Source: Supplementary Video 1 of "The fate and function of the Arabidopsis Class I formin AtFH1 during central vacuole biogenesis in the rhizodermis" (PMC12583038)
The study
The authors use fluorescent protein markers, mutants, inhibitors and quantitative image analysis in Arabidopsis thaliana seedling roots to ask what happens to the membrane-spanning formin AtFH1, an actin organizer, and whether it plays a part in vacuole organization and tonoplast (vacuolar membrane) movement.

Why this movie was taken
It is the wild-type recording, to be compared with a matching one from an fh1 mutant. The living root rhizodermis (epidermis) expresses the tonoplast marker VHP1:mGFP, shown in greyscale, so bright outlines are tonoplast. No drug treatment is mentioned. It is a single panel, a single confocal plane from a spinning disc microscope, with the root oriented vertically; the tilted black edges fit the described drift correction and rotation. The paper's measurements are on atrichoblasts (non-hair cells), but cell types and the direction of the root tip are not labelled here. There are 61 frames, with a printed clock from 0 to 120 s, so about 2 s apart. Scale bar 10 µm.

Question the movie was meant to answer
Does the tonoplast in these cells change in position or shape over two minutes, and if so how much and where?

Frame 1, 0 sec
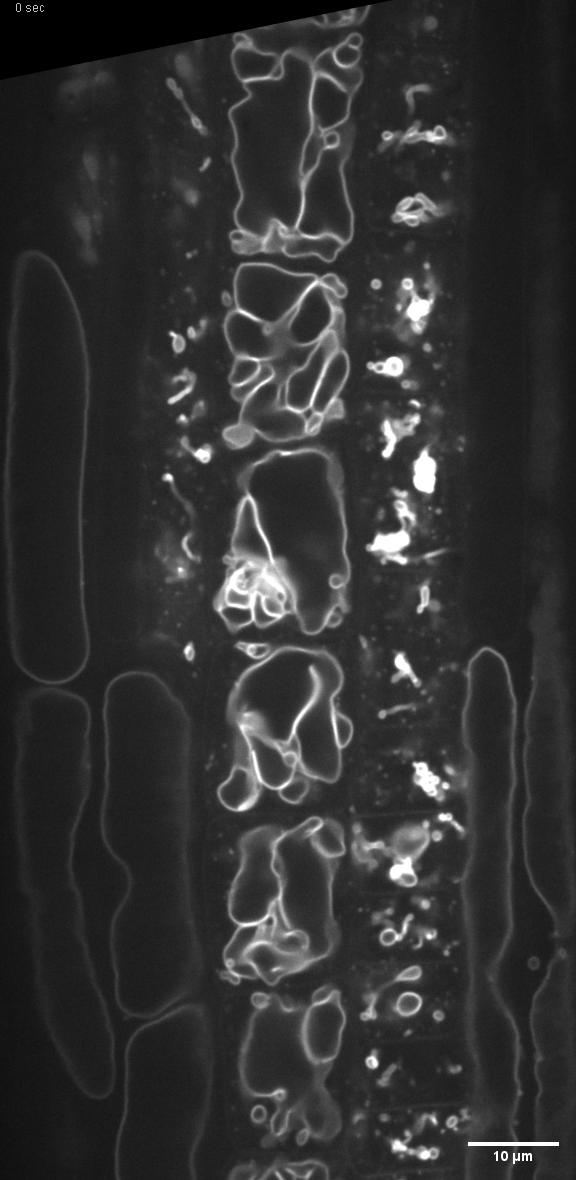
The tonoplast separates the vacuole's acidic, solute-rich sap from the cytoplasm, and here it is marked by VHP1, a pyrophosphate-driven proton pump that helps energise it. As root cells mature, small tubular vacuoles are known to enlarge and merge into a large central one, which lets a cell expand with little new cytoplasm. Actin and myosin are known to move and shape this membrane, so the formin AtFH1 could influence it. This wild-type recording sets the baseline of tonoplast motion for comparison with fh1.

Neighbouring files are in different states. Cells of the central file, about 20 µm long, hold vacuoles that nearly fill them but are still lobed and divided by membrane folds, with small compartments crowded at some cell ends. One plane cannot show whether these lobes connect in depth. The flanking files contain only short tubules, rings and bright clusters in abundant cytoplasm. The central cells are probably atrichoblasts and their neighbours trichoblasts, which are known to vacuolate later. The elongated cells outside them each show one smooth vacuole outline; they may be lateral root cap. Folded membrane gives the central cells slack to reshape, but movement cannot be judged from one frame.

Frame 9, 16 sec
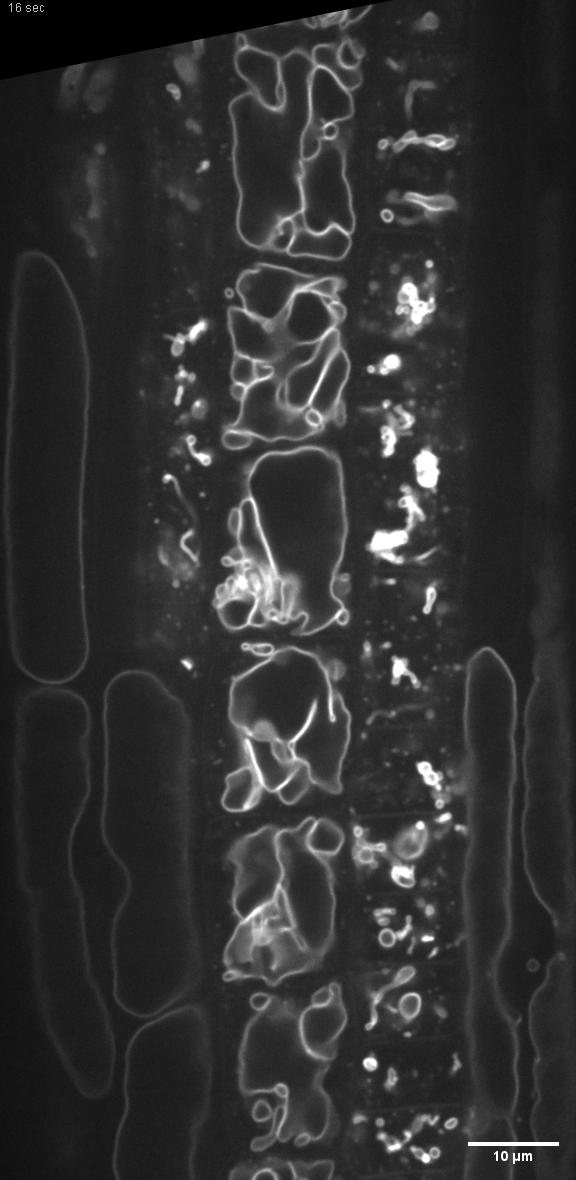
In the central file the wild-type tonoplast remodels within seconds, mostly at internal folds and crowded cell ends, while the cells keep their overall outline. In the fourth full cell down, the free edge of a fold withdraws by roughly 3–4 µm, a second fold comes into view near the side, and a lower lobe bulges into the lumen by 8–10 s, then flattens. In the cell above, the packed compartments spread along the end wall toward the large lumen. In the topmost full cell, a lobe at the upper end deepens.

Actomyosin-driven cytoplasmic flow probably pushes and pulls these folds, though membrane sliding through the plane could look similar and no fusion is clear. The smooth vacuoles of the outer cells barely move, so drift cannot explain this. The flanking-file tubules change shape but mostly stay put. Because the fourth cell's fold ends freely, the lumen on its two sides is joined in this plane. Other lobes may also be joined out of the plane: in other work, bleaching tests found about 95% of vacuoles in wild-type root-tip epidermal cells connected, including some that looked separate in single sections (PMC11635288).

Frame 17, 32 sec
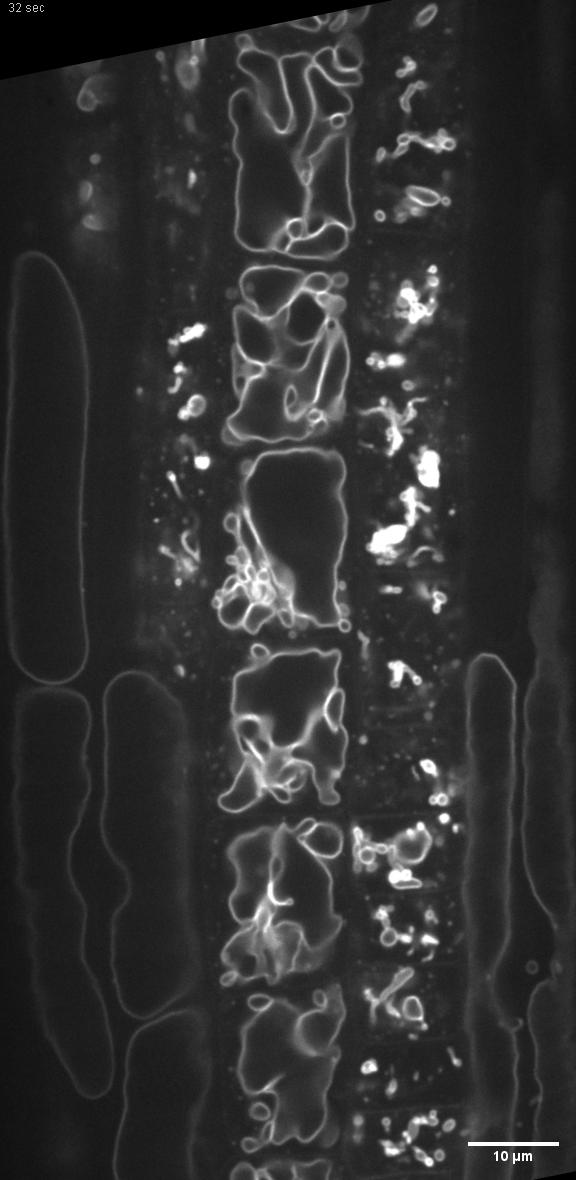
The wild-type tonoplast folds are dynamic and reversible, as the fourth cell shows. Its free-ended fold has stopped withdrawing and extends back toward the side wall, meeting a small side compartment by about 24–26 s, and the partition still spans the lumen at 32 s. The side fold has meanwhile become a closed loop in this plane. The cell below does the opposite: its lower partition gives way by about 22 s to a hooked free edge that persists. A partition that spans one plane need not separate the lumens in depth.

These are probably curved sheets moved by cytoplasmic flow and actomyosin, so their edges cross the focal plane; membrane fusion or fission is possible but not shown. In the third cell, a compartment swells into the lumen around 22–26 s, then blurs, probably leaving focus. The topmost cell's upper invagination deepens by another 2–3 µm. The outer cells' smooth vacuoles stay steady, but the flanking-file tubules also bend and rearrange, about as much as the central folds. Remodelling therefore belongs to both kinds of rhizodermal vacuole, folded and tubular, and not to the smooth outer ones.

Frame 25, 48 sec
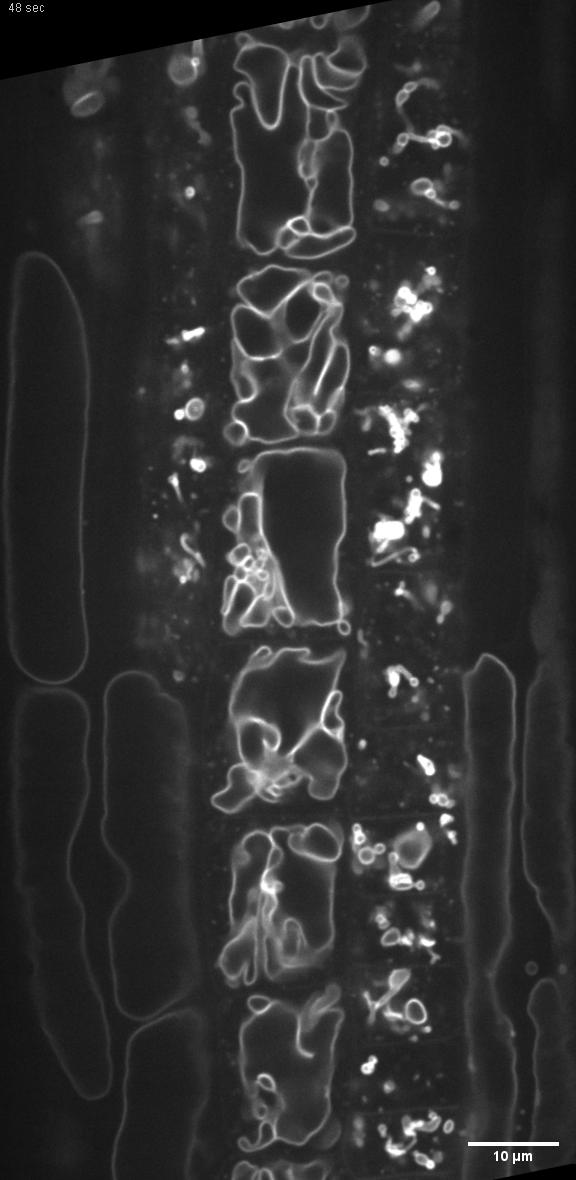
The wild-type tonoplast keeps redistributing space inside the cells without visibly advancing toward one simple vacuole. In the third cell, the main lumen yields about 2 µm along one side wall, and from about 40 s a slim compartment beside it widens into a blunt finger pointing away from the crowded end. Cytoplasmic flow along the cortex probably drives this, although membrane rising into the plane would look similar. The main lumen's area falls by only about 5%, so this is a local exchange.

In the second cell, the hanging loop gives way by 38–40 s to small compartments at the end wall, which settle as a clear pair by 46 s. This plane thus becomes more subdivided, without proof of fission.

Partitions remain temporary: the fourth cell's cross-partition parts in the middle from about 36 s, and one half curls into a free-ended hook by 44 s while the other half still bounds the lower side compartment. The fifth cell's hook is replaced by lengthwise folds, and the sixth cell's rounded bulge becomes a hooked fold. The outer cells' smooth vacuoles stay still, again arguing against drift.

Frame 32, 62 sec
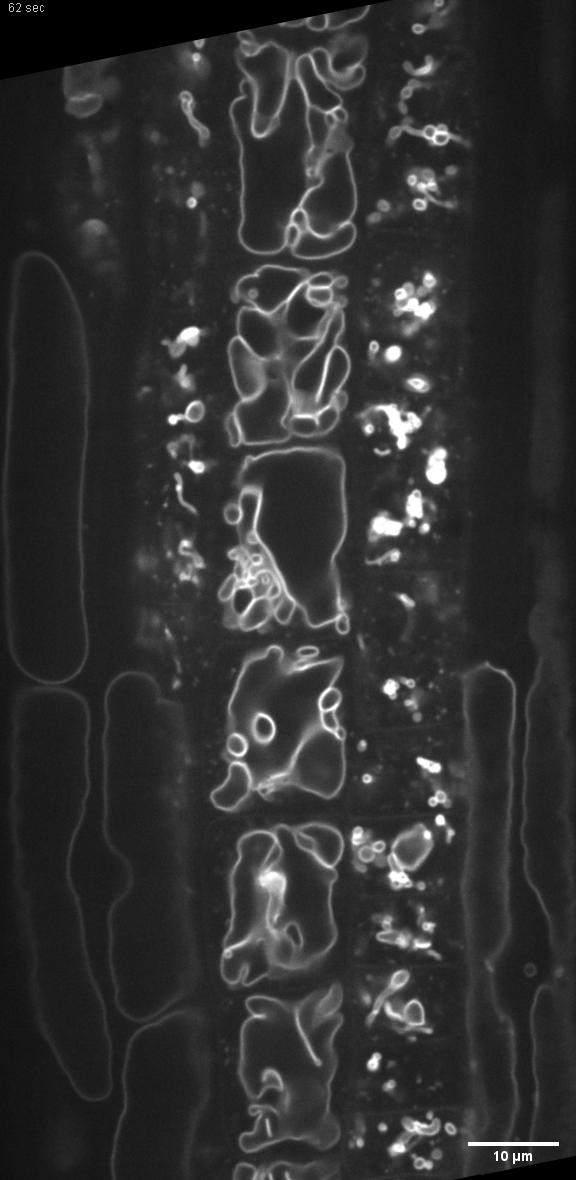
The wild-type tonoplast now changes topology in this plane, most clearly in the fourth cell. Its hooked fold breaks up at 50–52 s and is replaced by a closed ring about 2–3 µm across, standing free in the lumen from about 56 s to 62 s, while a smaller ring rounds up beside the side wall. The free ring's rim is about twice as bright as single tonoplast, like the partitions and folds, where two membranes lie back to back. It is therefore probably a curled fold or a finger of vacuole, lumen-filled and wrapped in a thin cytoplasmic layer, cut crosswise; a strand filled only with cytoplasm would have a single-membrane rim. A native intravacuolar sphere, known elsewhere with about twofold brightness (PMC4411111), would look the same, so fission is unproven. The compartment on the opposite wall also pinches into two outlines by 60–62 s.

In the third cell, the crowded compartments shuffle and the main lumen tapers at that end without losing area, while the finger persists. The fifth cell's lengthwise folds gather into a bright, hazy knot, probably obliquely cut membrane, and the sixth cell's hooked fold straightens and lengthens.

The outer vacuoles remain steady, with no net simplification across the file.

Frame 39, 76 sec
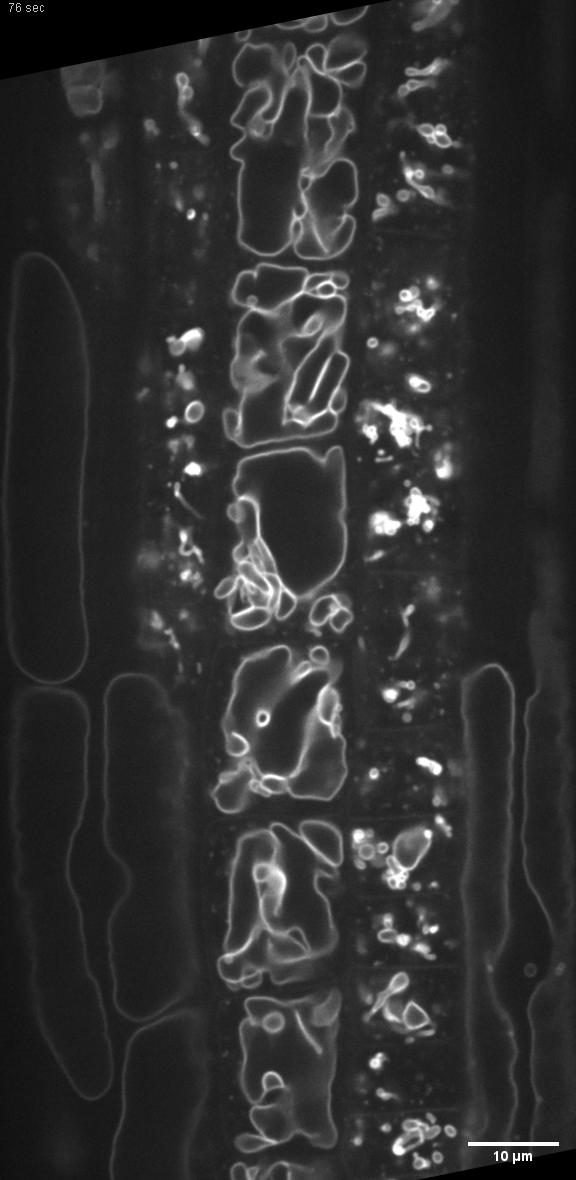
The wild-type tonoplast keeps exchanging space locally, and the third cell's main lumen now withdraws about 3 µm from the end wall, between about 64 and 72 s. A rounded compartment appears in the vacated lower corner at 66–68 s and then subdivides into several, while the side wall above it rounds out and the upper corner becomes notched. The lumen's area falls by only about 6%, so the bulging side wall makes up part of the loss. The crowded compartments turn from rounded outlines into stretched, overlapping folds, as flow or actomyosin pulling would probably produce.

In the fourth cell, the free ring narrows steadily to about 1.5 µm while its centre shifts only about 1 µm. A tapering finger or a small sphere leaving the plane would both do this. The partition bounding the lower side compartment, hazy at 64 s, becomes sharp and continuous by 70–74 s, and a hazy fold reaches in from the opposite upper corner. The paired outlines on the side wall become one again, so that split was reversible in this plane.

In the fifth cell, a small ring and a curved fold resolve beside the bright knot, supporting obliquely cut membrane. The topmost cell's deep invagination gives way to smaller lobes. The outer vacuoles remain steady.

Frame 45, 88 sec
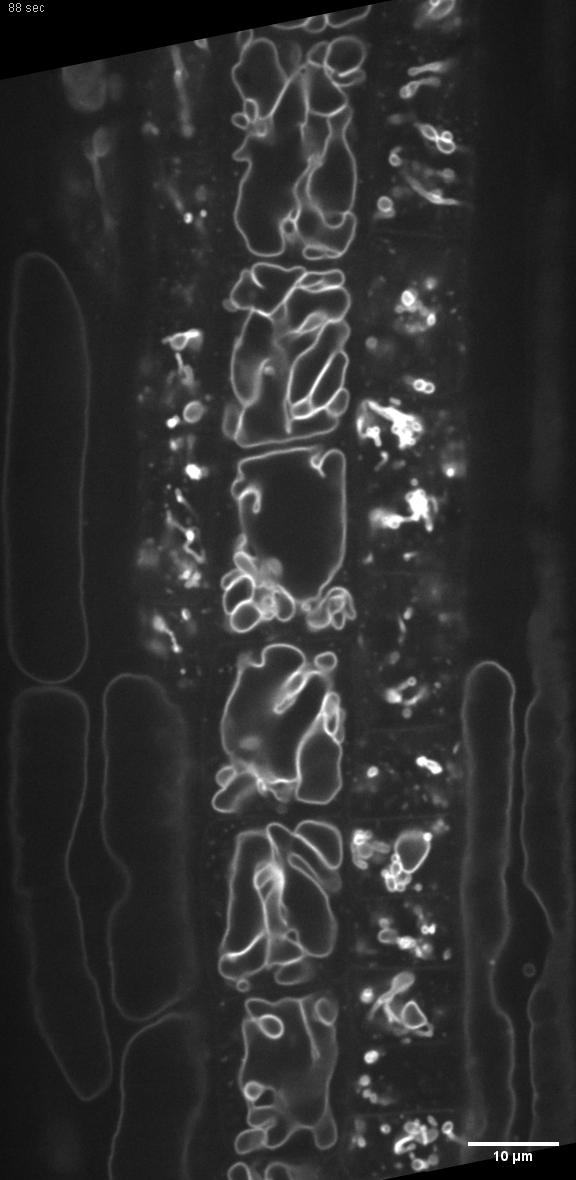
The third cell's finger compartment, separate in this plane since about 40 s, opens into the main lumen. Its partition fades from the lower end upward around 82–84 s, leaving a free edge that curls into a hook about 2 µm long by 88 s. Such a retreating rim suggests a curved sheet sliding out of the plane, probably pulled by actomyosin or flow; fusion would also join the spaces. The crowded compartments, stretched at 76 s, round up again, as if tension on them had eased, while the upper-corner notch sharpens into a small forked fold.

In the fourth cell, the free ring shrinks to a bright spot under 1 µm by 80–82 s and is gone by about 86 s, as the tip of a finger or the cap of a sphere would when leaving the plane. The hazy fold at the upper corner sharpens into a double-walled, blunt-ended finger in the lumen, consistent with a cytoplasmic invagination that may also carry a small vacuolar lobe.

The fifth cell's folds, by contrast, now divide its lumen lengthwise. With the outer vacuoles still steady, opening and subdivision continue side by side.

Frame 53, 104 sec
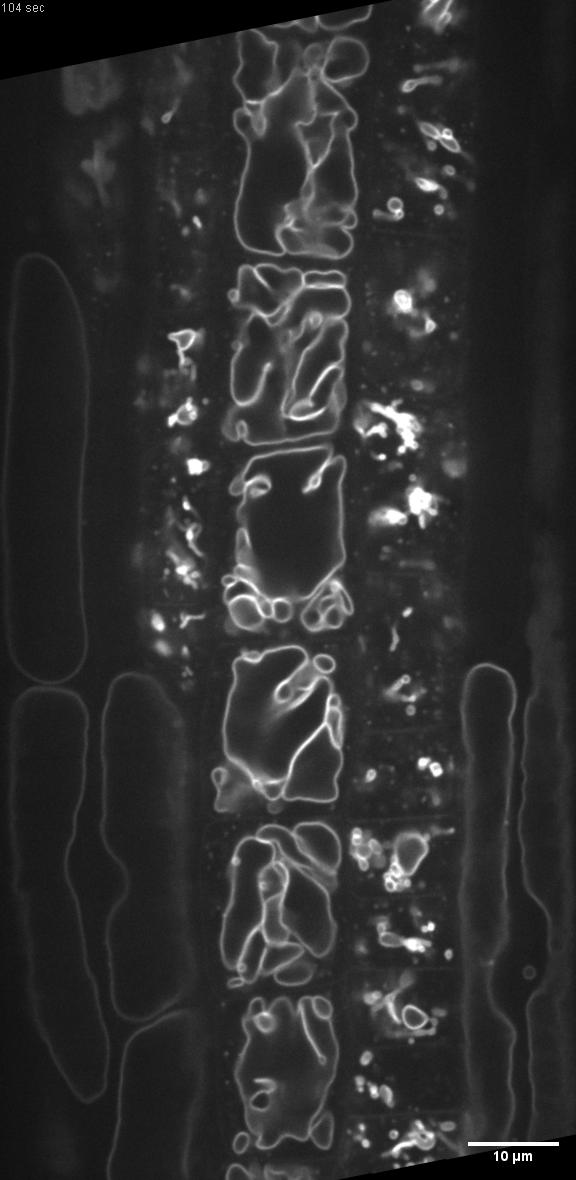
The third cell's tonoplast now folds inward as its crowded end clears. The forked notch at its upper corner lengthens from about 2 to 4 µm, mostly by 96 s, into a narrow invagination with a swollen tip, probably a cytoplasmic finger pushed or pulled in by actomyosin. The opposite hook curls into a small loop, as a curved sheet crossing the plane would. By 102 s the hazy compartments bulging into the lumen are gone from this plane, while those remaining line the end wall and the cluster in the opposite corner pushes upward. This looks like redistribution, not proven fusion.

In the fourth cell, the partition beside the lower side compartment straightens by about 98 s, turning that compartment triangular, perhaps because the membrane is under tension. The double-walled finger persists, so some invaginations outlast the transient rings. The second cell's paired slender compartments merge in outline into one hooked loop. The outer vacuoles remain steady, and the file still shows no net simplification.

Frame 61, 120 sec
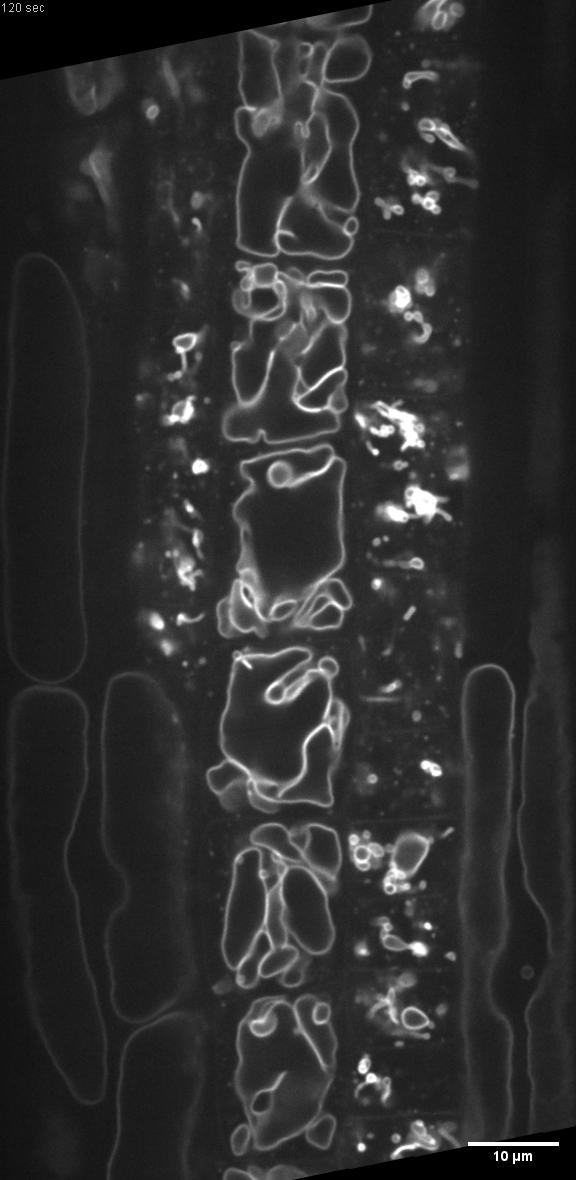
The third cell's invaginations now seem linked across its lumen. The loop in one upper corner loses its visible attachment to the wall and becomes a hazy disc by 110 s, as a rounded membrane cap grazing the plane would. By 118 s it sharpens into a ring about 3 µm across at the tip of the lengthened opposite finger. These were probably parts of one curved sheet or invagination, shifted through the plane by flow or actomyosin; an intravacuolar sphere remains possible.

In the topmost cell, the compartment along the lower end wall opens into the main lumen by about 108 s, leaving a free fold standing up from that wall. In the second cell, the folded upper lobe resolves by 118 s into a closed ring flanked by small compartments, and lower down the hooked loop loses one long side, widening the adjoining lumen. The fourth cell's straight partition bends again, so any tension was brief, while its double-walled finger persists.

Over two minutes, the wild-type tonoplast moves by micrometres at folds and cell ends, and the flanking tubules rearrange too, while the outer vacuoles stay steady. The fourth cell ends with fewer partitions in this plane and the third with more, so the file as a whole shows no net simplification. That is the baseline for fh1; these images alone cannot identify the force or AtFH1's role.

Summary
VHP1:mGFP marks the tonoplast around vacuoles of different architecture. At 0 s, the central-file cells hold large but lobed and folded vacuoles, the flanking files contain tubules, rings and bright clusters, and the outermost cells each show one smooth vacuole. Folded tonoplast provides slack that actomyosin and cytoplasmic flow, known to move vacuoles elsewhere, could reshape.

Over two minutes, the central-file folds retract, extend and curl. In the fourth cell, a fold withdraws by 16 s and returns by 32 s, a ring stands free from about 56 s, narrows steadily and is gone by 86 s, then a double-walled finger persists to 120 s. In the third cell, the main lumen withdraws about 3 µm from the end wall at 64–72 s, a side compartment opens into it at 82–84 s, then an inward fold lengthens and ends at a ring by 118 s. The fourth cell loses partitions while the third gains them, so the file shows no net progress toward single vacuoles. The flanking tubules rearrange about as fast as the central folds. The outer vacuoles barely move.

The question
Yes: the wild-type tonoplast changes both position and shape. Folds and lobes in the central file commonly shift 1–4 µm within seconds to tens of seconds, mainly at internal partitions, crowded cell ends and some side walls, while each cell keeps its overall outline. The third and fourth cells at 0, 32, 62, 88 and 120 s show this best. The outer vacuoles shift by no more than about 0.3 µm in two minutes, which argues against whole-root drift.

The movie answers whether and where clearly, but how much only partly: one plane cannot separate in-plane motion from membrane crossing focus, or prove fusion or fission. Compartments that look separate here may be joined in depth, as bleaching tests found for most wild-type root-tip epidermal vacuoles (PMC11635288). The movie cannot show AtFH1's role alone. In the one fh1 recording the central tonoplast pattern changes at a similar overall rate, but one root of each cannot settle whether the mutant differs.

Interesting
First, the smooth outer vacuoles barely move, while both folded and tubular rhizodermal vacuoles do. The outer ones may lack slack membrane, be held taut by turgor, or belong to cells with weak actomyosin activity. The contrast is clear, the cause uncertain. Imaging actin there, and mild osmotic shrinkage to create slack, would separate these.

Second, the third cell's small compartments thin out at one lower corner while a cluster appears in the opposite one (66–120 s). Cytoplasm carrying small vacuoles may be moving across the cell; I am moderately confident of redistribution, but not that the same compartments moved. Fast volumetric imaging with a cytoplasmic marker, with and without latrunculin B, could test this.

Third, rings appear free in the lumen (fourth cell, 56–84 s) or at an invagination's tip (third cell, 118–120 s). The fourth cell's ring has a rim about twice as bright as single tonoplast, like known partitions, so two membranes probably lie back to back there. That argues against a strand filled only with cytoplasm and fits a vacuolar finger, a curled fold or a native intravacuolar sphere. Marker-induced bulbs are less likely: they are described as threefold or brighter (PMC4411111), and a VHP1:mGFP line was reported free of obvious ones (PMC12821817). Z-stacks with cytoplasmic and lumenal dyes or markers would show which.

